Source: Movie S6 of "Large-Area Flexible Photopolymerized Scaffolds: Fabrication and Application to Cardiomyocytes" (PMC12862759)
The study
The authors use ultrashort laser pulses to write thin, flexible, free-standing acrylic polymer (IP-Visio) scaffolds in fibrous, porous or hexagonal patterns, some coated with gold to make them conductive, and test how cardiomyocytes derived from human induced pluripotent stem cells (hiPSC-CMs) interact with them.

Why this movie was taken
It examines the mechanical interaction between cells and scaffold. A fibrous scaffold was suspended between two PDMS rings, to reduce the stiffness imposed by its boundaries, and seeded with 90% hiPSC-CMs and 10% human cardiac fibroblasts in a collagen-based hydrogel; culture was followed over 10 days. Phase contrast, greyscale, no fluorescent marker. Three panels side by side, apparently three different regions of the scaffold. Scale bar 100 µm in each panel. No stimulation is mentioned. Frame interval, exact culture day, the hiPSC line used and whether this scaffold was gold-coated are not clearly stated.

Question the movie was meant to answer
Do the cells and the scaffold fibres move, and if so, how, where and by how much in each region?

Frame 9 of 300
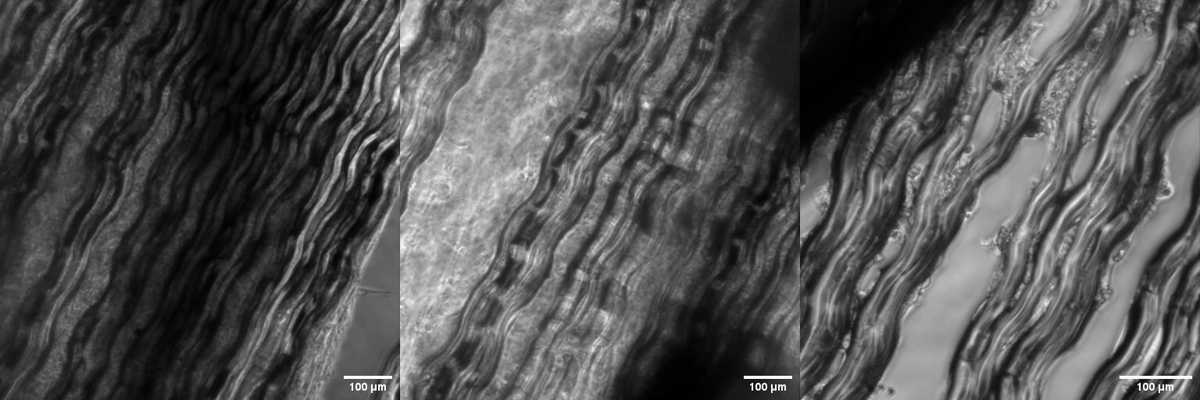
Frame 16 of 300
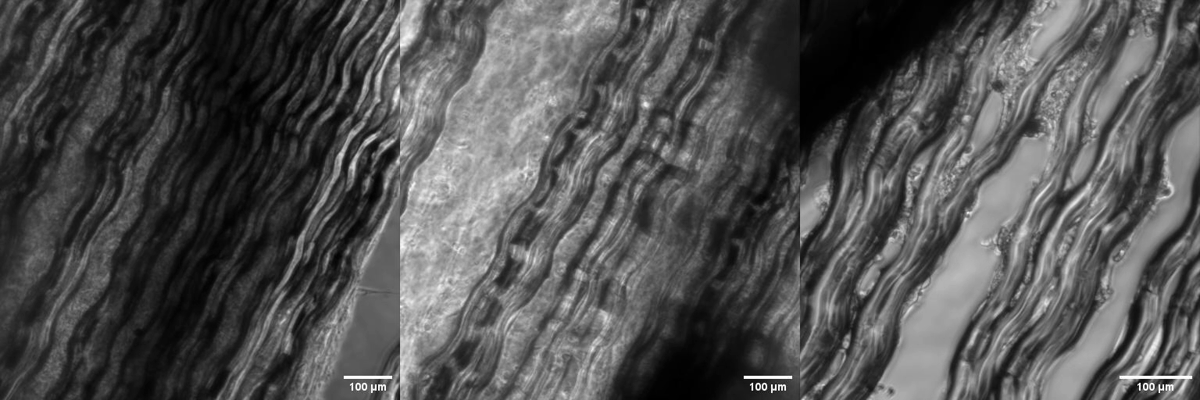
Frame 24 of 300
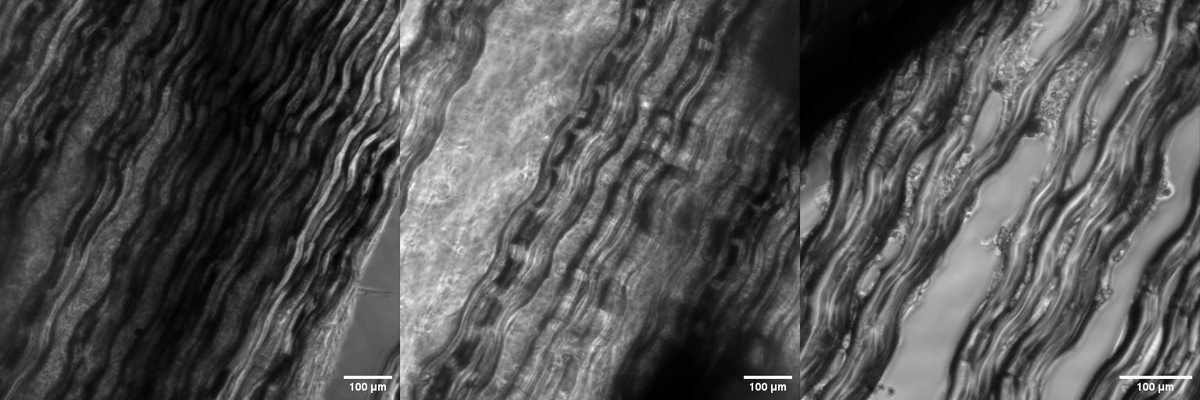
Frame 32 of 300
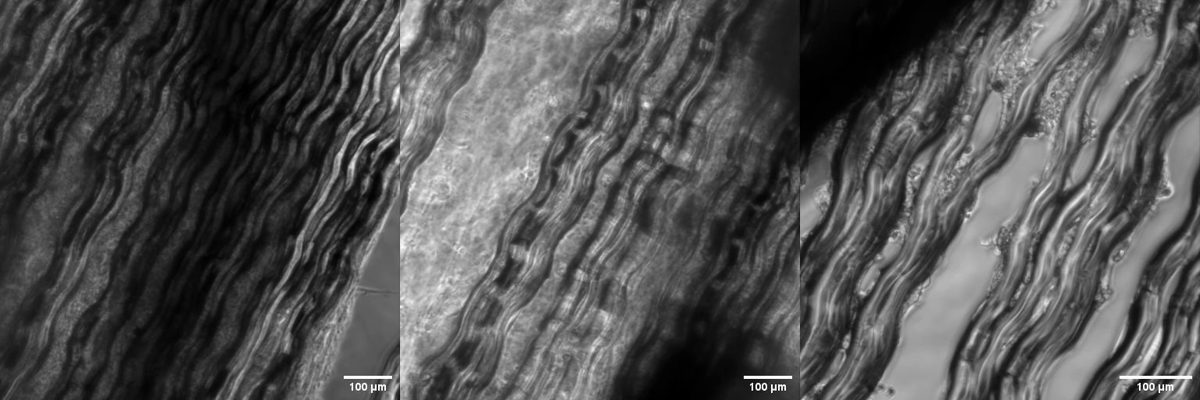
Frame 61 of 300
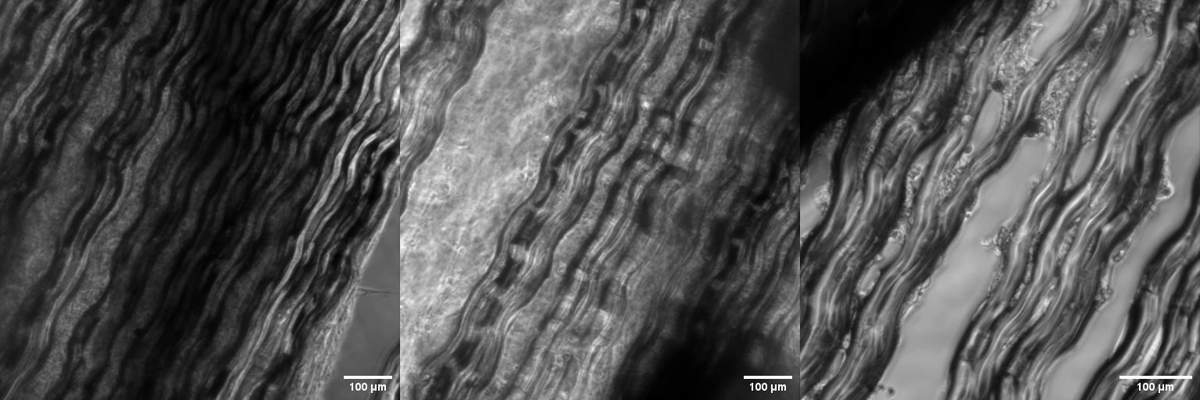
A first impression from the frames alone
The sheet's rhythm walks through every phase of the bundle's beat, so it is not a 2:1 block of the same pacemaker. Seen: bundle peaks near 6, 36, 66, 97, 128, 159, 188, 219, 250 and 282; sheet peaks near 23, 78, 133, 186, 239 and 290. Calculated from these, each sheet beat falls at about 0.57, 0.39, 0.16, 0.93, 0.65 and 0.26 of a bundle cycle, a steady backward walk. The interval ratio is about 1.7 rather than 2. Established knowledge: a sheet driven by every second bundle beat would keep a fixed phase. Inference: two independent pacemakers lie side by side. Because cardiac cells can in some conditions be paced by stretch, the walk is also a natural test: a repeated bundle swing of about 3 µm next to the sheet does not capture it at any phase sampled.

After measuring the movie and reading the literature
Neighbouring heart-cell layers beat to different clocks
In one view of a heart-cell-covered scaffold, a cell sheet beats about every 1.7 s while the fibre bundle beside it beats every 1.0 s without a fixed one-beat-in-two phase, and the sheet itself has two parts that start 0.4 s apart and end almost in step.

What cannot be tested comes first. There is no calcium, voltage or staining in this field, and the clip lasts about ten seconds. Electrical isolation, its cause and any coupling are inferences.

What is seen is solid but small: one sheet-bundle border and six sheet beats. The bundle beats every 30.7 frames, about one second. The sheet contracts in the opposite direction, more slowly, well above quiet-frame variation. All six beats fall at changing phases of the bundle cycle, with even intervals, so a 2:1 block from one pacemaker is excluded, as the first reader said.

The sheet is not one clock. Its lower part beats near frames 22.5, 77.5, 132, 185.5, 239 and 291; its upper part near 35, 84.5, 134.5, 185, 237.5 and 289. In the second beat, with the bundle at rest and no correction applied, timing steps from 78 to 84-85 within about 100 µm. Two fixed sources, mixed in nearly constant proportions, explain all five beats tested. A single travelling wave fits less well.

The first reader's backward walk belongs to the lower part. The upper part visits three phases twice each (0.96, 0.60, 0.22; 0.89, 0.60, 0.25). Six beats cannot tell a 5:3 lock from coincidence. "Every phase" is too strong, and full independence is unproven.

Within the sheet, the lower part leads by 12.5, 6.9 and 2.5 frames, then trails by 0.4, 1.9 and 2.1. This looks like two pacemakers coming into step, but it happened once. Simulated independent clocks rarely do it if they are as steady as the bundle, yet do it in 11% to 25% of runs with larger jitter. A quadratic drift fits well, and a slow rhythm in the left region also speeds up without an identified partner. Entrainment is possible, not favoured.

The stretch-pacing inference fails: the bundle carries the sheet only about 1 µm, and reported mechanical pacing takes about 15 minutes.

A second rhythm appears in two of three regions of this movie and in none of three other movies, which are coarser in time and differ in preparation.

The paper's Figure 3e plots one box on the bundle only. Its results text, supplement and graphical abstract mention no second rhythm. Independent rates with repeated overtaking are already published for pairs of human cardiac spheroids. New here is the setting: adjacent layers of one scaffold tissue. It matters as a caution, because one box on a fibre can make a patch look more synchronous than it is.

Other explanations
1. 2:1 block of the bundle's pacemaker: excluded by the changing phase. Probability 0.02.
2. Higher-order coupling (5:3, or 6:5 if the weak beats are the sheet's true rate). For: region B, third-harmonic coherence 0.89. Against: region A gives 0.24; independent clocks with ratios 1.4-2.0 reach 0.89 in 7% (third order) or 31% (any order to five) of simulations; a Wenckebach 5:3 should give uneven intervals. Not resolvable with 6 beats. Probability 0.12.
3. One sheet source with a changing conduction path. For: A precedes B early; in beat 5 the timing gradient is smooth. Against: the lag changes sign; beat 2 is a step; weights of two fixed sources explain all 5 beats tested. Probability 0.2.
4. Convergence is drift or wander, not coupling. For: a quadratic fits the six lags better than an exponential (residuals 0.007 against 0.73); larger jitter makes it unremarkable; the left local rhythm also shortens. Against: B lengthens while A shortens, and the change slows at every beat (about 0.8% by chance order), but this pattern was picked after seeing it. Probability about 0.5 for the convergence alone.
5. Passive recoil, regression residue, compression or focus artefact. Against: sheet beats occur with the bundle at rest, move oppositely and appear in raw flow. Encoder-like steps near 76, 151 and 226 are too brief. Probability 0.02 for the main beats; the weak beats are less certain.

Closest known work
Nearest: PMC8313529 (passages opened): pairs of human spheroids (75% hiPSC-CM, 25% cardiac fibroblast) beat independently without compression at 0.86 and 1.54 Hz, one repeatedly overtaking the other's phase, and synchronise mechanically under compression. Same: two rates, ratio about 1.8, phase overtaking. Differs: separate spheroids. Left as new: the same behaviour between adjacent layers of one suspended scaffold tissue, and two sources within one sheet. That is a change of setting, not of principle.
PMC3123623 (passages opened): cardiomyocytes with different rhythms synchronise through fibroblasts, and lose and recover synchrony. Differs: single-cell chains on chip.
PMC5797104 (passages opened): theory and summary of mechanical entrainment; pacing takes about 15 min. It undercuts the claim that a 10 s clip tests stretch pacing.
PMC8178324, PMC12900431, PMC10295015: search listings only, not opened.

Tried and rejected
Whole-panel frame differencing hid most sheet beats. Treating the sheet as one trace merged two sources and gave a false close pair of peaks, 23.5 and 35.8; regional traces and raw tile timing corrected it. A 5:3 lock could not be separated from chance. Projection perpendicular to the local passive motion kept the upper-sheet beats but lost region A, whose motion is almost collinear with the bundle's. Mechanical non-capture: at bundle peaks the sheet is carried only about 1 µm, against 2.2-2.8 µm just inside the bundle, and known mechanical pacing takes minutes, so the clip is not a test. Entrainment as the preferred reading of the A/B convergence was withdrawn after the wider-jitter simulation. A search for a second rhythm in the right region found no dominant residual period.

